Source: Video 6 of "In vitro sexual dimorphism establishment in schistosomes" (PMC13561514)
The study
The authors mechanically transform cercariae (the larvae shed by snails) into schistosomula, keep them in modified Basch's medium with foetal bovine serum or human serum plus human red blood cells, and follow their development.

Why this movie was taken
It belongs to co-culture tests in which worms grown in vitro were placed with opposite-sex adults grown in mice. Here the male is an adult recovered from an infected mouse by portal perfusion (day 42 or 47 after infection; the paper gives both) and the female was grown entirely in culture. They were kept in 24-well plates at one female per two males, in medium with 20% human serum, at 37 °C and 5% CO2, and checked daily. Single panel, apparently transmitted light, with no fluorescent marker described. No clock, scale bar or labels are visible in the frames supplied; frame interval and exact time in co-culture are not stated. Many frames are duplicates.

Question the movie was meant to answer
How do a culture-grown female and a mouse-grown male behave towards each other when kept together?

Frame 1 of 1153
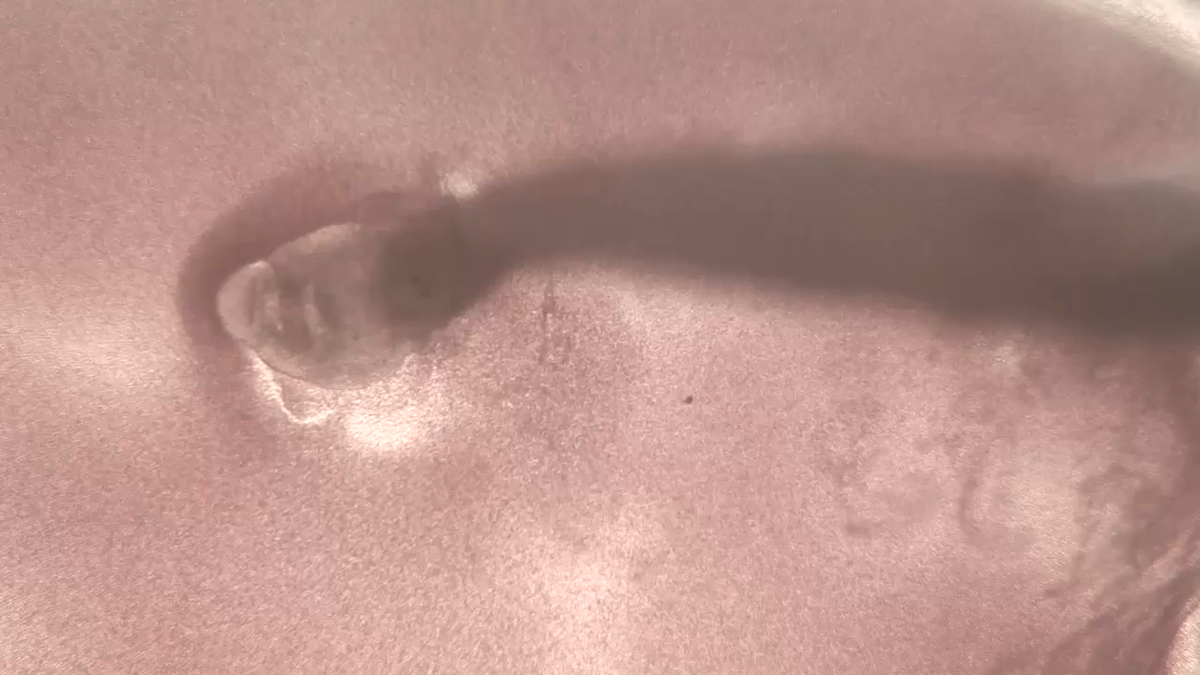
Schistosomes have separate sexes, and their reproduction depends on prolonged body contact. The muscular male folds the sides of his flattened body into a ventral gynaecophoric canal that holds the thinner female, while oral and ventral suckers provide grip and the oral sucker also serves feeding. Work on host-derived worms shows that pairing drives the female's ovary and vitellaria to mature, partly through a male-made dipeptide, β-alanyl-tryptamine. The experiment asks whether a female that has never been in a mammal can still recognise, or be recognised by, a male that matured in a mouse, and whether the two make or keep contact.

At this moment one stout worm lies extended across a granular layer, probably the human red cells supplied as food. Its thick trunk blocks most of the light, while the narrower, translucent front end shows internal folds, probably the oral sucker and its muscular wall. The girth suggests the male, but one frame cannot settle the sex. A darker band curves around the head; it could be a shadow, displaced red cells or part of another worm. No second worm or occupied canal can be made out with confidence, so pairing is not established here, and neither is its absence.

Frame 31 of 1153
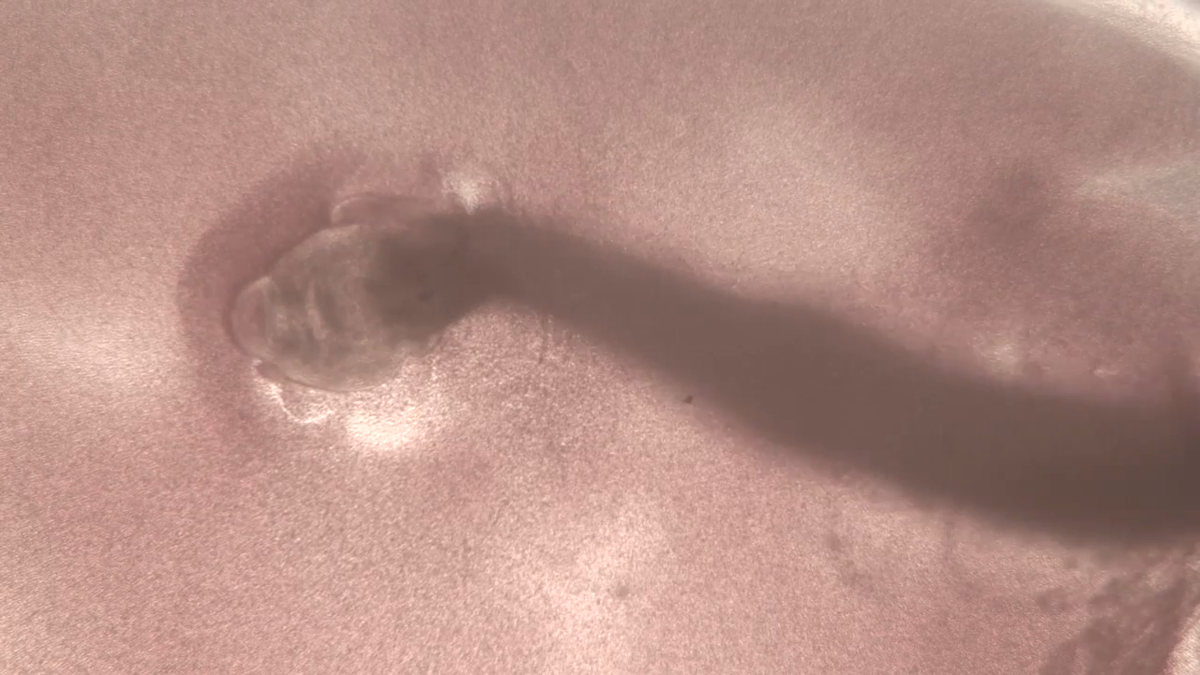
The worm is anchored by its front end and swings the rest of its body around that point, while a second, slender structure slides out from under its neck. The trunk sweeps steadily to one side, pivoting just behind the head and ending in a shallow S-bend, while the head barely shifts against the red-cell layer. The oral sucker, the ventral sucker or both are probably gripping the well floor, though the grip itself cannot be seen. The blurred trunk seems to ride above the plane of the sharper head, which fits this. Bending of this kind would come from longitudinal body-wall muscles shortening more on one side than the other, so the worm's neuromuscular system is active.

Late in the interval a translucent, blunt process emerges at the neck and comes to lie along the side of the head, its tip outlined by a bright rim. It moves while the head holds still, so it is probably not a passive head fold. A male's ventral canal opens at about this level, so the front end of a held female is a good candidate, but no sucker or mouth can be seen on it yet. The dark band around the head stays put as the trunk moves, making displaced red cells or a shadow likelier than a second worm there.

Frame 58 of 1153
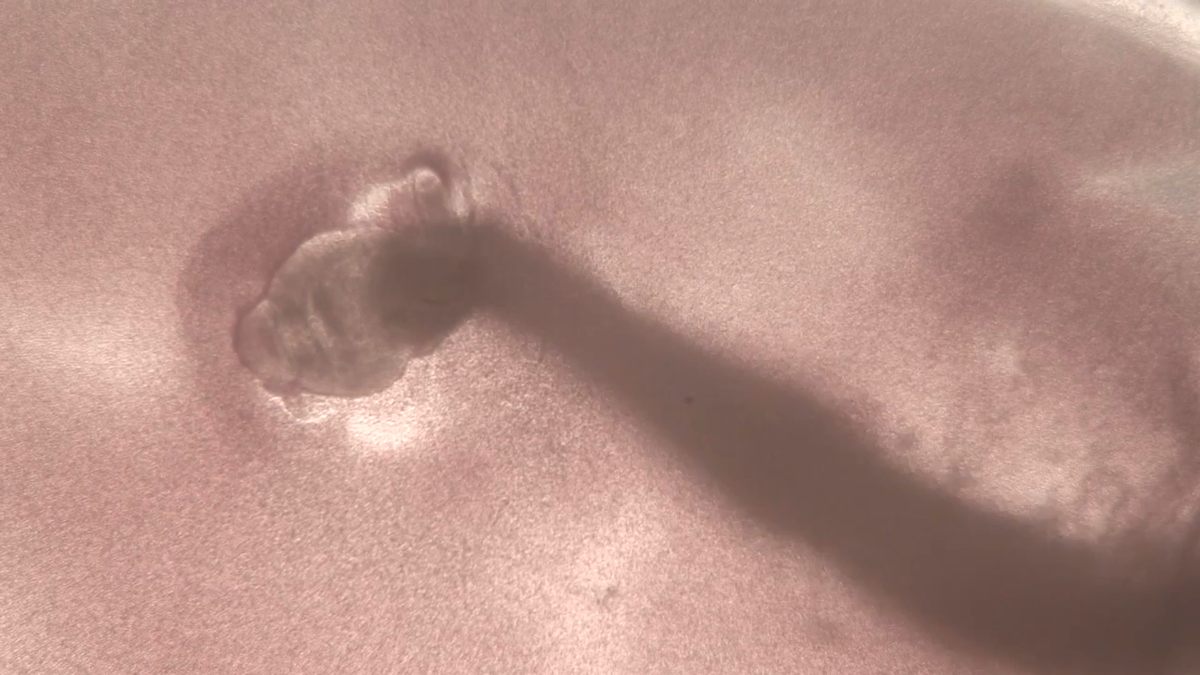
The slender process beside the neck swings round on its base, and its shape now points to the front end of a second, smaller worm. About midway through the interval its pale tip shows a darker centre, as a small sucker would. It then pivots away from the head and ends as a rounded knob on a short stalk, standing out from the neck. A bright, granular patch remains where it had been lying, probably red cells that it pushed aside. This is active bending, because the larger worm's trunk has almost stopped by then.

The larger worm meanwhile finishes its swing. The trunk bends further the same way until about the middle of the interval, then nearly stops, while the head turns only slightly in place. This again fits an anchored front end with body-wall muscles bending the rest.

The process comes out just behind the head, where a female's front end would leave the male's canal. The male's own ventral sucker also sits there on a short stalk, so it remains an alternative, but the swing from beside the head to outward looks wide for a sucker. No body can be traced behind the process, so how much of a partner is held is unknown.

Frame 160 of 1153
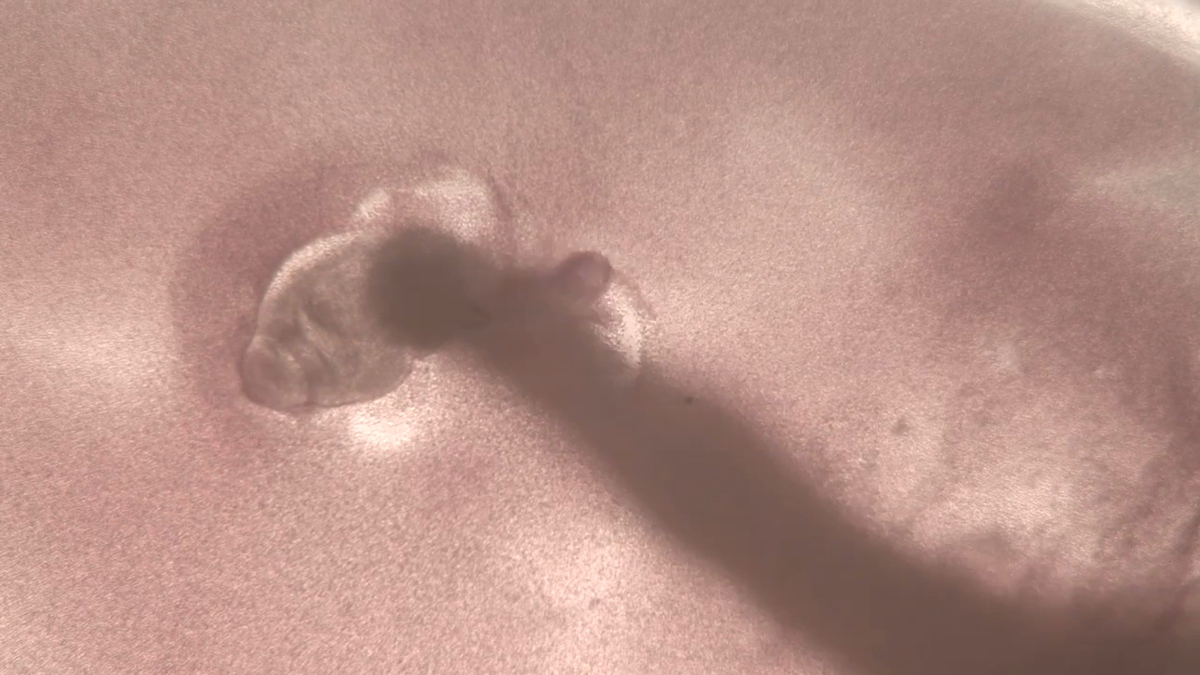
A second, smaller worm shows its front end beside the larger one's neck. Soon after the start the process bends back on itself and its tip faces the viewer as a round, pale-rimmed cup with a darker centre, which is what an oral sucker around a mouth looks like. The cup is a quarter to a third as wide as the trunk beside it, and the stalk behind it is narrower still. The larger worm already has its own oral sucker at its head tip, so this one probably belongs to the culture-grown female.

The female then slips beneath the male's neck. She disappears from the first side, pokes a soft, pale tip out briefly on the opposite side, draws back under, and emerges again near the end from the trunk's edge, pointing towards the rear. This crossing under the body fits a front end reaching out of the male's ventral canal, and is too wide for a fixed body fold. Her hind body is not visible, so being held in the canal is an inference.

The broad, pale lobe left beside the head does not move once she has gone, so it is a cleared print in the red-cell layer. The male mostly holds his anchored posture, his trunk rocking slightly, while the scalloped margin of his head becomes smoother.

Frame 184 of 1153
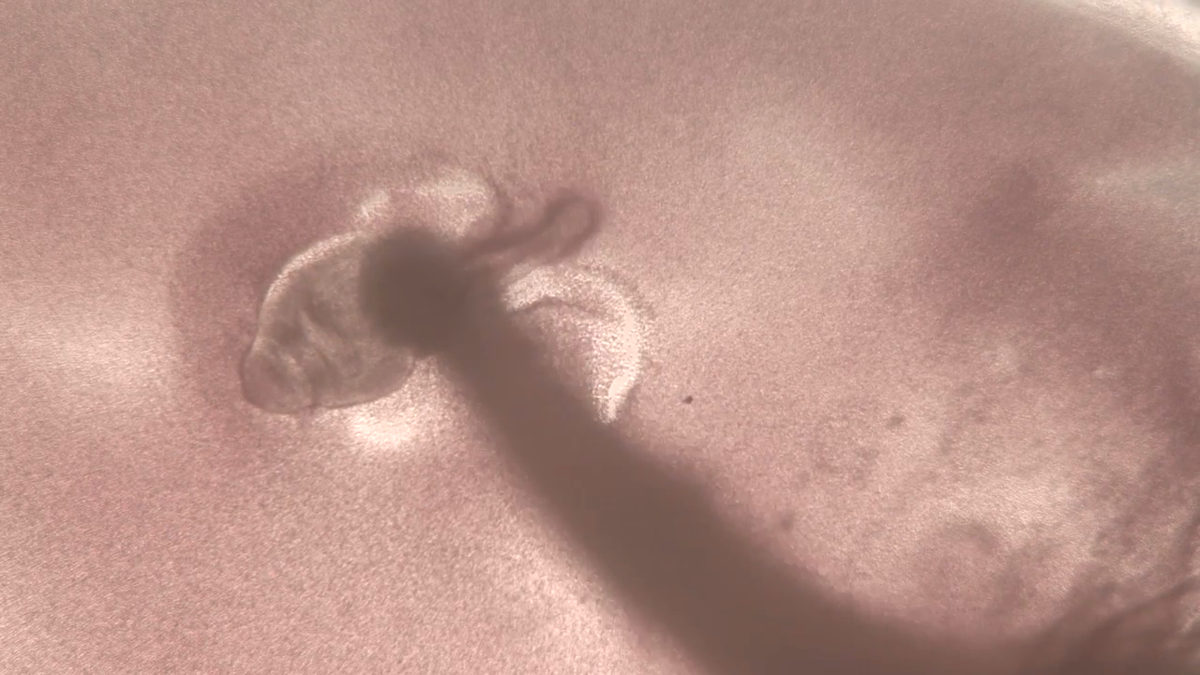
The female, as the slender process probably is, now reaches out freely from beside the male's neck. What was a rounded knob lengthens, draws back towards the neck, then extends again as a thin stalk with a broader, blunt tip, about as long as the male's trunk is wide. Circular muscles squeezing her body and longitudinal muscles shortening it could produce this alternation. Reaching from a base that stays near the front of the male's ventral canal is what a held female would be expected to do, and in work on paired adults females can protrude well out of the canal [PMC3542114]. Her body cannot be followed inside the canal, so full pairing is likely rather than shown.

The male's trunk meanwhile bends away from her while his head stays anchored. This uncovers a bright, granular crescent that does not move with him, so it is probably disturbed red cells rather than worm tissue.

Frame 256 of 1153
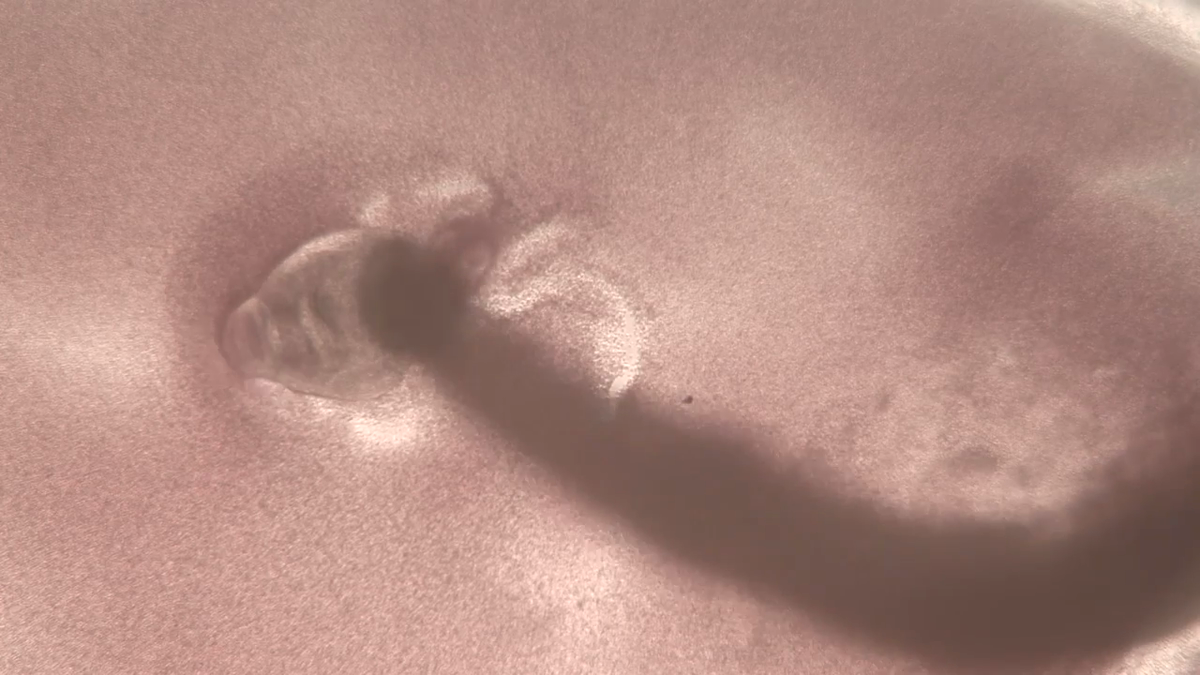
The female keeps probing and then withdraws, showing her sucker as she does so, while the male begins to move his own head. Her front end shortens, stretches out again with a blunt tip, then draws back in steps until only a small stub remains against his neck. Each time it shortens, its end turns towards the viewer and shows a pale ring with a darker centre, as a small sucker would. She lengthens and shortens on her own schedule, even while his trunk is swinging, so she has her own muscle activity. Her base stays at his neck throughout, so this withdrawal looks like retreat along him, probably into the canal, rather than separation.

His trunk first bends further away, then reverses and sweeps back over the edge of the pale crescent, which stays put, supporting disturbed red cells. Meanwhile his translucent head narrows and pushes its tip forward, with sharper cross-folds inside. Circular muscles probably squeeze it longer, perhaps to re-seat the oral sucker; no feeding can be seen.

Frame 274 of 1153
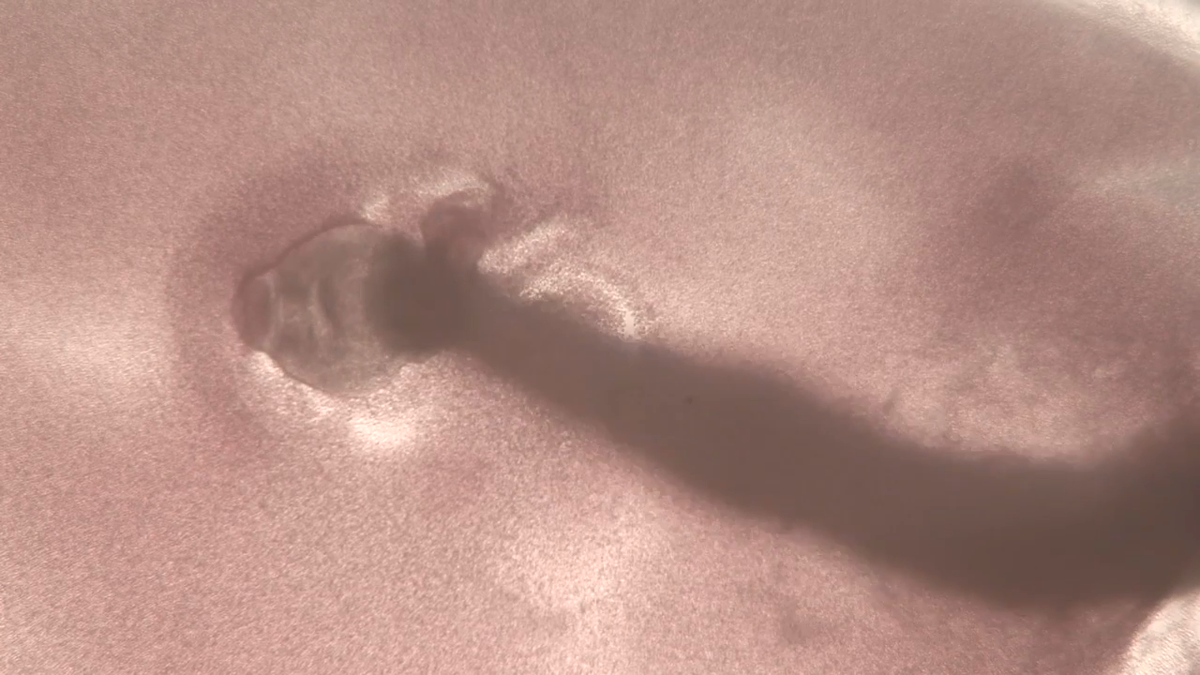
The male's head shortens just after its forward stretch, while the female's front end pushes out again beside his neck. His translucent tip draws back and blunts, and the head becomes rounder. Longitudinal muscles have probably taken over from the circular muscles that squeezed it longer. Such alternation could re-seat the oral sucker, but no release or new grip can be seen.

Her front end regrows from its stub into a short, thick knob with a blunt end, turning from the trunk side of the neck towards his head, and her pale sucker ring goes out of sight as it turns. The earlier withdrawal was therefore not a lasting retreat, and she still keeps her place at the front of his canal. She emerges as his head contracts, so the two movements could be coupled, but one coincidence cannot show it.

The male's trunk continues its return sweep, slowly at first and then faster. It passes over a stationary speck that stays faintly visible, which fits a trunk lifted above the well floor and pivoting on the anchored front end.

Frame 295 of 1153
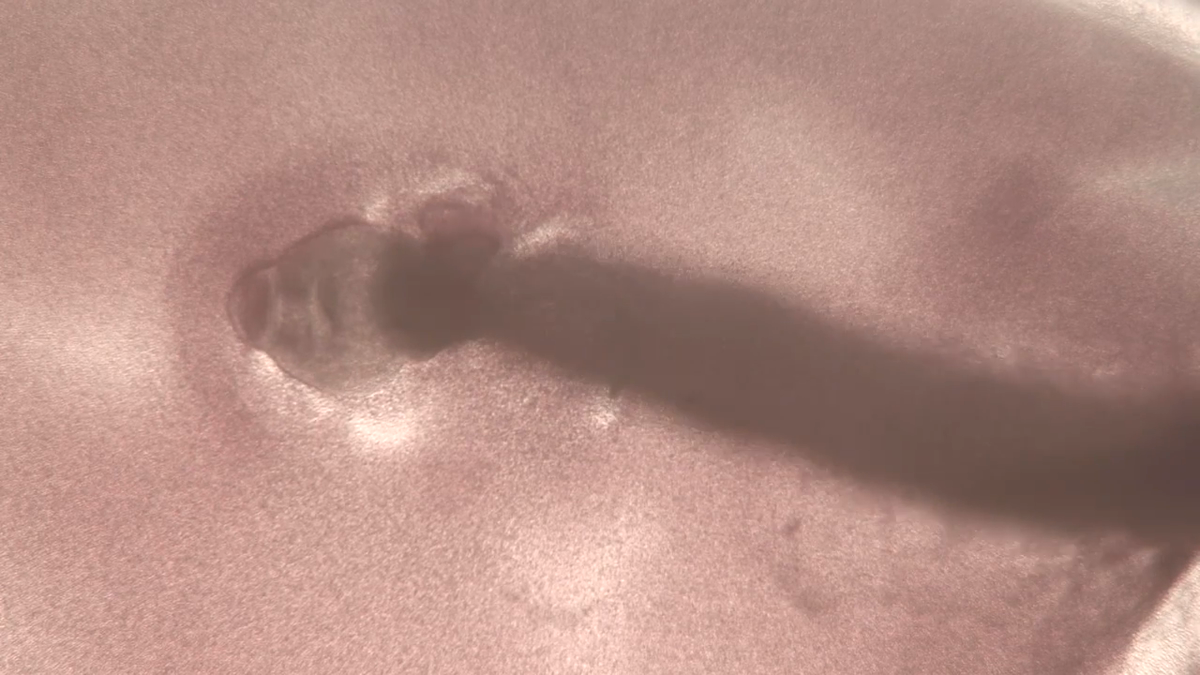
The male straightens as his return sweep carries on, so the muscle contraction that held his trunk's S-bend is probably relaxing, or being opposed by shortening along the other side. The trunk swings about the neck and flattens towards a straight line, fastest around the middle of the interval and more slowly afterwards. It covers most of the pale crescent, while the head's base stays in place. The front end is therefore still the likely anchor, and the swing repositions the body without moving the worm along.

The female's front end stays out beside his neck as a low, broad bump, shortened but not gone. His trunk moves closer on that side as she flattens, so it may have pushed or partly hidden her. That she keeps the same place through the swing fits a partner held at the neck rather than one lying loose on the floor. His head tip pushes slightly forward again, probably another small oral-sucker movement. Her hind body still cannot be followed along his trunk.

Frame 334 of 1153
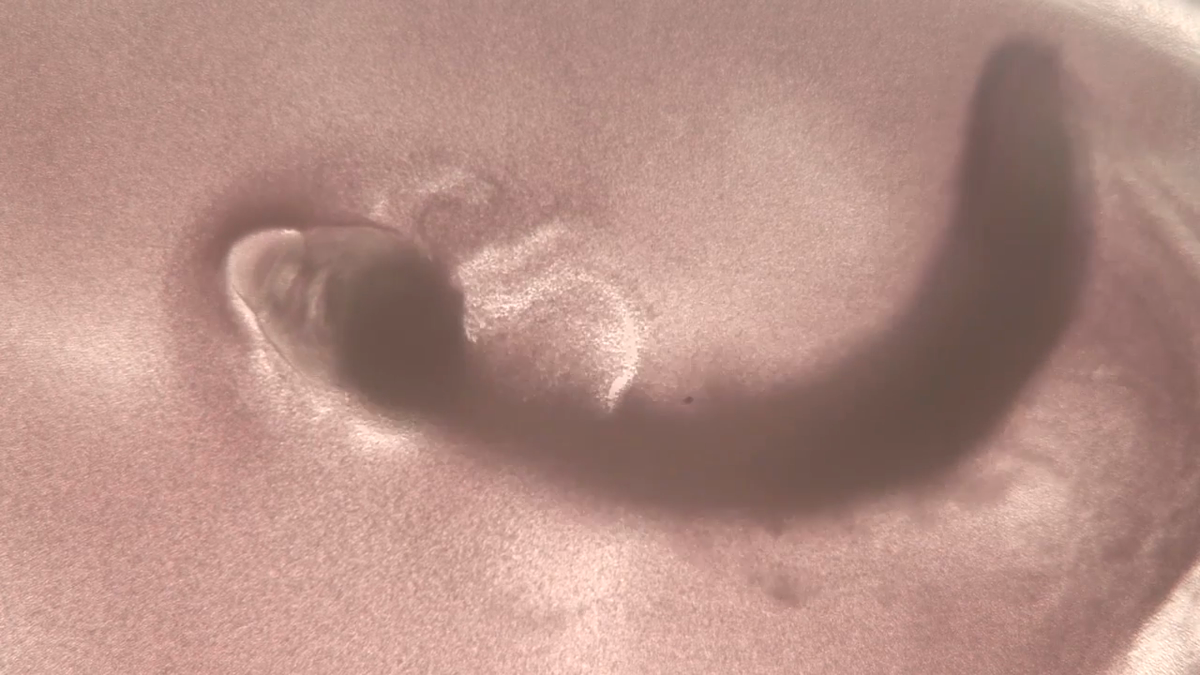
The female shows herself once more and then vanishes as the male breaks a near pause with a strong whole-body curl. For about the first half of the interval his trunk hardly moves, while her front end rises beside his neck and a pale, rounded opening appears on it, probably her sucker turned towards the viewer. As he begins to curl she shrinks back against the neck within a few frames and is gone before the curl is complete. She has withdrawn under him or been covered as his neck turned. A faint, curved outline of the same shape stays in the red-cell layer, so her front end had probably been pressing on it.

The middle of his trunk bows away from her side as the rear swings towards that side, making a deep J. Longitudinal muscles probably shorten along the inner side of the curve, while the head turns and narrows without leaving its place, so the front end still seems anchored. His rear end comes into view as a single blunt tail with a paler tip, and no second body trails from it. A female shorter than the male could lie entirely within the canal.

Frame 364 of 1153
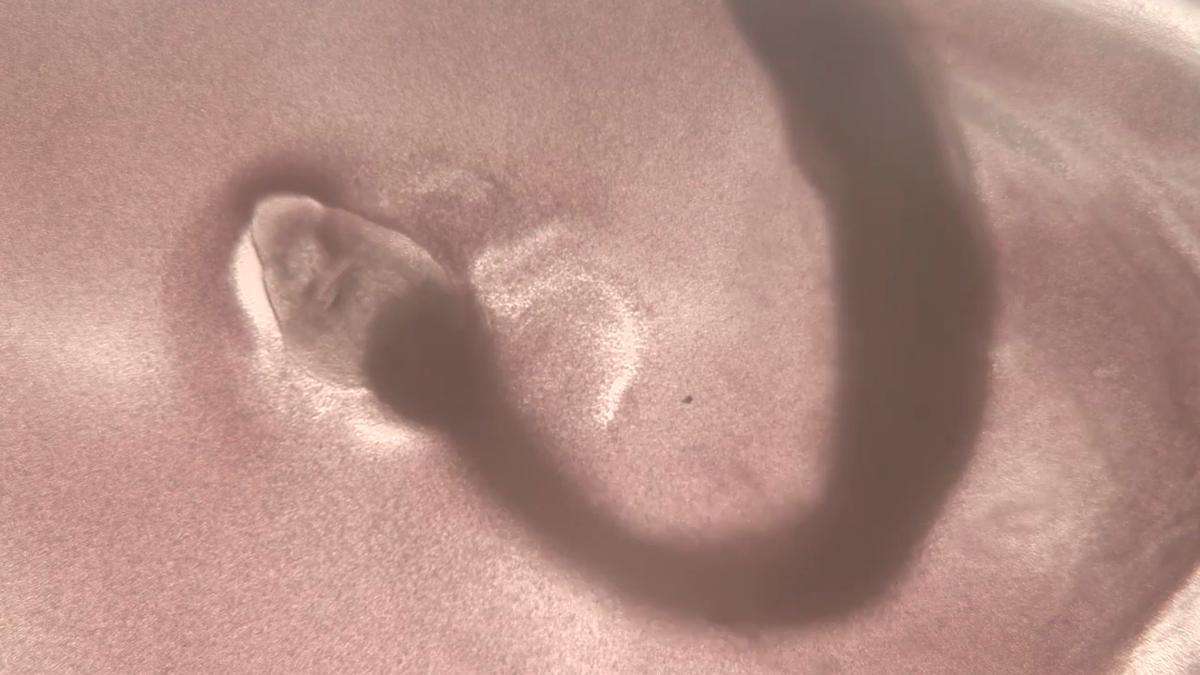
The worm deepens its curl from a J into a U, slowly at first and faster late in the interval, and its rear swings out of view. Longitudinal muscles on the inner side are probably still shortening, but the worm also seems to stretch: the front part of the trunk thins, and more body fits between the neck and the field edge than before. Circular muscles could be squeezing that region longer, although a change in tilt would also alter its apparent length.

The rear trunk looks broader, with a small step along its inner edge. This would fit a male's flattened body turning to show the margin of its canal, but a skin fold is equally plausible, and no female can be seen within it.

The head turns and exposes more of its internal folds while staying in its hollow, so the front-end anchor probably holds. The female's front end has not returned beside the neck, while its faint outline stays in the red-cell layer as a print. Whether she is still held under the male cannot be told from this interval.

